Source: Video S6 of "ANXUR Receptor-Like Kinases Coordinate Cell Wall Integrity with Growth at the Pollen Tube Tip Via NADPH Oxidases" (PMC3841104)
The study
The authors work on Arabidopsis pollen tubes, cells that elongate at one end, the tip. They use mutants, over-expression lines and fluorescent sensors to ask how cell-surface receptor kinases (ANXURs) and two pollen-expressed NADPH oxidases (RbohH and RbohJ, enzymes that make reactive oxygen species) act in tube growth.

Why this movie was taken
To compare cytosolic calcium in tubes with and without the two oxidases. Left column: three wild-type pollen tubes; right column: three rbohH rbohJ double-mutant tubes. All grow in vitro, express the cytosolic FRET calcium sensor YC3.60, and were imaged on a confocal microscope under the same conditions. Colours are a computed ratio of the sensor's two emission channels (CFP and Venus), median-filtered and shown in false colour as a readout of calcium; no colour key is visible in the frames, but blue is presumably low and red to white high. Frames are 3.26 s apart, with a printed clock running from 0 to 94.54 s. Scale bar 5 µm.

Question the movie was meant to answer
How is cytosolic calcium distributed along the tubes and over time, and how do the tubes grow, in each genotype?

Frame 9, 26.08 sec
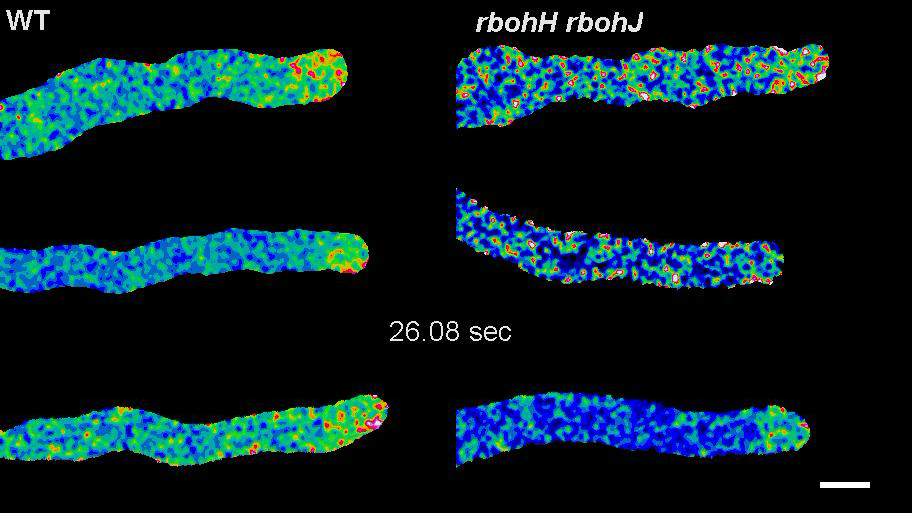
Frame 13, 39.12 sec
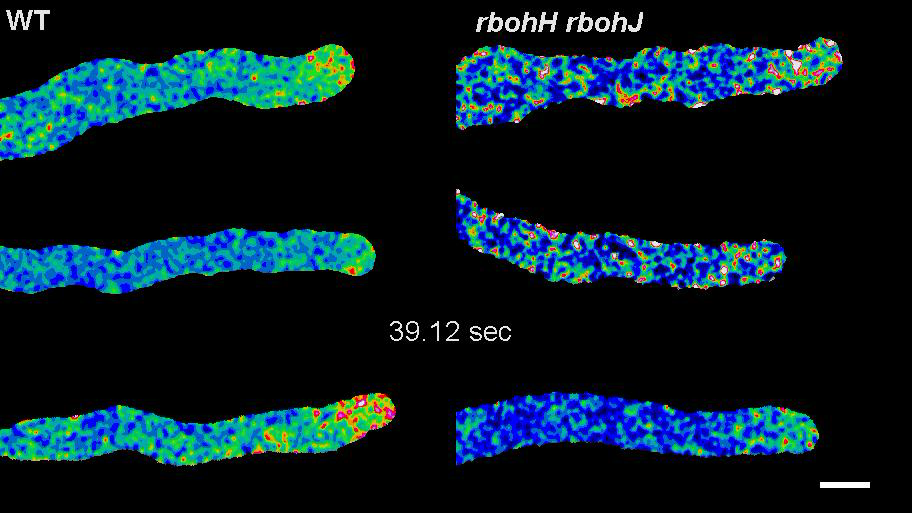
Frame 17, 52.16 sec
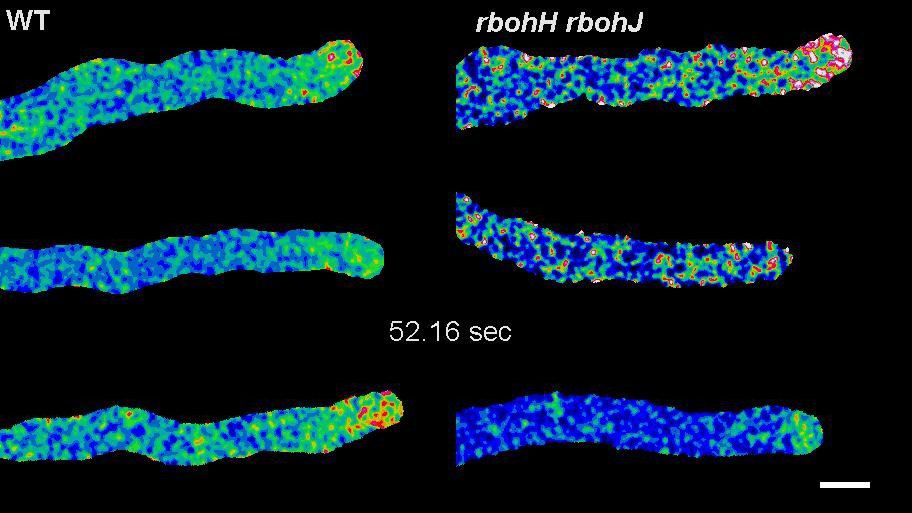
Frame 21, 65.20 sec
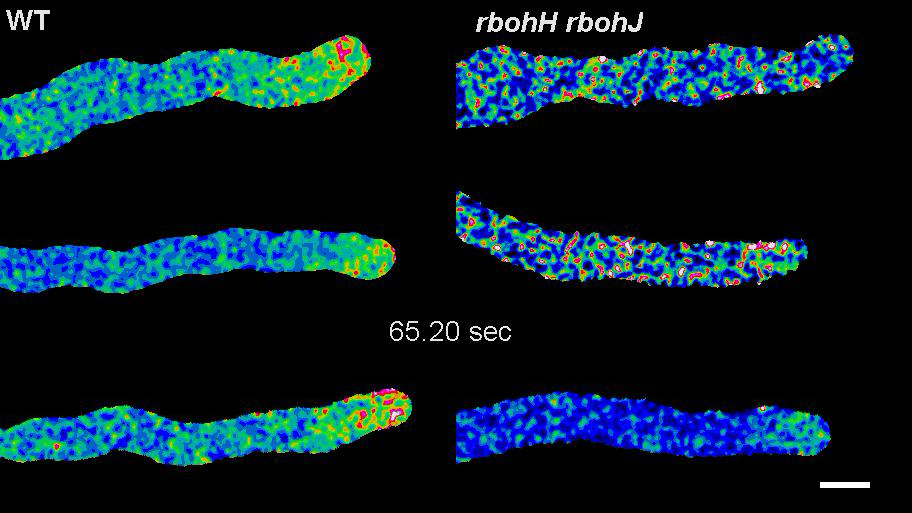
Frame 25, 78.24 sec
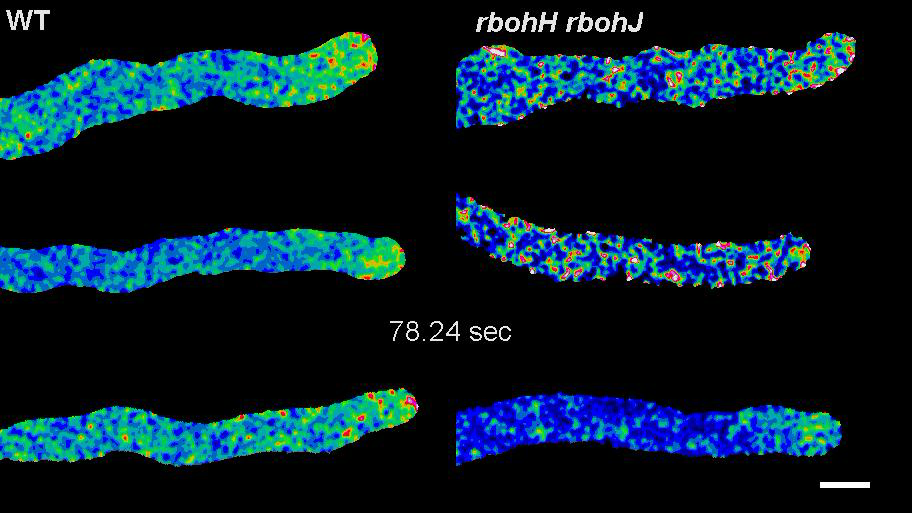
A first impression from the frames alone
One dome-wide calcium surge separates a growing state from a stalled, flaring state. Seen: this tube gains most of its length by about 52 s with apical calcium usually raised. It takes a last growth step while calcium is low and scattered (42.38-48.90 s), then surges across the whole dome at 52.16 s. The surge is gone by 55.42 s, and afterwards the tip nearly stops and keeps no standing gradient. Inference: the surge may be a switch, for example stretch-triggered entry large enough to disrupt apical actin or secretion and stop growth. Alternatively it may only be a result of growth stopping. A single event cannot separate these.

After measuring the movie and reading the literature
Mutant pollen tube pauses beside a calcium surge
One pollen tube lacking two oxidase enzymes stopped for about 13 seconds right after its largest calcium flare, but only 2 of 5 pauses in the three mutant tubes directly followed a tube's largest flare, and nearly equal flares did not stop growth, so the flare cannot be called the switch.

What is untested comes first: nothing in this movie can show whether the calcium surge causes the pause. That needs a triggered surge and faster frames. The surge-pause coincidence in the upper mutant tube is one event.

Pollen tubes grow with a calcium high point at the tip. Without RbohH and RbohJ that high point and growth both become irregular. In the upper mutant tube growth breaks from 0.095 to 0.027 um/s at frame 17 (bootstrap 16.3-17.8) and is nil over frames 18-22. Frame 17 has the tube's highest dome signal, nearly double frame 16, with the shaft unchanged; shaft patches never jump so far. The median tip-minus-shaft difference then falls from 2.33 to 0.52. Drift and repeated frames do not explain this.

The 'one surge, two states' description is too strong. Frame 27 shows a second dome-wide flare, arriving after its pause began, and frames 4 and 10 flare nearly as high without slowing growth. Growth partly resumes over frames 22-27. The gradient was already unusually low in frames 15-16, though this decline is marginal (p = 0.056).

Counting pauses in all three mutant tubes gives five; two begin straight after the tube's largest calcium value, three do not. The mutant tube in Video S7 also pauses twice and resumes. Pausing is therefore normal for this mutant, and I favour (0.6) an ordinary pause with the surge near the end of a fast phase.

Evidence on the other side: higher dome calcium goes with later slowing in all three mutant tubes (rho -0.22 to -0.44; p 0.04-0.09), and in one of three wild-type tubes. A growth-stopping surge predicts that, but so does calcium that lags growth. The lag is significant only in the upper tube after correction. Arrested wild-type tubes show low baseline plus spikes (PMC5853864); here the gradient is lower in four of five pauses, but large flares fall inside only two, so the match is partial.

The source paper reports the class of behaviour, gradients steep then abolished within seconds and more variable growth, in 30 tubes, but not this event. Fig. 7B and S10B appear to picture this tube at frame 8, yet their trace matches none of the movie's three mutant tubes, while the wild-type trace matches at r = 0.89. The published curve cannot check the event.

Overall: a real pause beside a real flare, of a known kind, with cause unresolved.

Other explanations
1) The surge slows or stops growth (the reader's switch): about 0.2. For: 2 of 5 pauses follow the tube's largest value (upper frame 17; middle frame 3, 0.170 to 0.028 um/s); calcium size goes with later slowing in 3 of 3 mutant tubes. Against: 3 of 5 pauses lack this order; frames 4 and 10 are tolerated; middle frame 24 (7.30) came during a pause already under way; lower tube frame 11 slows growth only from 0.074 to 0.056 um/s. The deciding test, triggering a surge and seeing whether growth stops, cannot be run on this movie; 3.26 s frames cannot order surge and stop.

2) Stretch-triggered entry after a growth step, as cause of the surge: about 0.3, compatible with the main reading. For: 0.95 um in frames 13-16 precedes it; one-frame lag in this tube. Against: 0.82 um over frames 10-12 is followed by falling calcium; PMC5853864 finds spikes in non-growing tubes. No membrane tension was measured.

3) Focus change or tip tilt: about 0.08. For: the tip bends upward and this tube's ratio is noisy. Against: apical width about 3.5-3.7 um through frames 14-24 and shaft edge shifts under 0.7 px. Raw channels are not available, so focus cannot be tested directly.

4) Ratio noise or repeated frames: about 0.03. Against: shaft-patch null, unchanged shaft, no near-identical frames.

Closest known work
Nearest, opened: PMC5853864, wild-type Col-0, same sensor, 4 s frames. At growth arrest the baseline and tip gradient fall and high-amplitude spikes appear (period 17.2 +/- 5.0 s, n = 6); in an oscillating tube calcium follows growth by about 4 s. Same: stop, low gradient, tip flares. Different: wild type; no single surge aligned to the moment of arrest in the passages read. What is left as new: only a surge-pause coincidence in one rbohH rbohJ tube. It cites Iwano 2009 and Ngo 2014 for spiking in slowing tubes.

PMC3841104 (source, opened): unstable gradient and jerky growth as statistics.

PMC5371762 (opened): lily, calcium follows growth; drug-induced stop. Different species.

Search listing only, not opened: PMC6092427, PMC11591785, PMC5694544.

Not in the open collection: PMC4001369 (Kaya 2014, rbohH rbohJ) and PMC2719123, which I took to be Iwano 2009. A remembered paper on pollen NADPH oxidases damping growth oscillations was not found. Any of these may already contain such traces.

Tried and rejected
About 8 s rhythm after the surge: autocorrelation weak (0.18 at lag 3, 0.27 at lag 5; 14 points). A general 'growth leads calcium' rule: significant in 1 of 6 tubes after correcting for lags. My first statement that the gradient fell over about 13 s before the surge: narrowed to frames 15-16, p = 0.056. A firm claim that the mutant pauses equal the wild-type arrest state: weakened, flares inside only 2 of 5 pauses. Shaft drift, tip narrowing and repeated frames: rejected. Matching the Fig. 7B trace with time shifts or reversal: no convincing match; shifted r values are as high for wild-type tubes. Weakness: the colour inversion is approximate (median colour residual 20), though a hot-pixel count gives the same four largest frames.

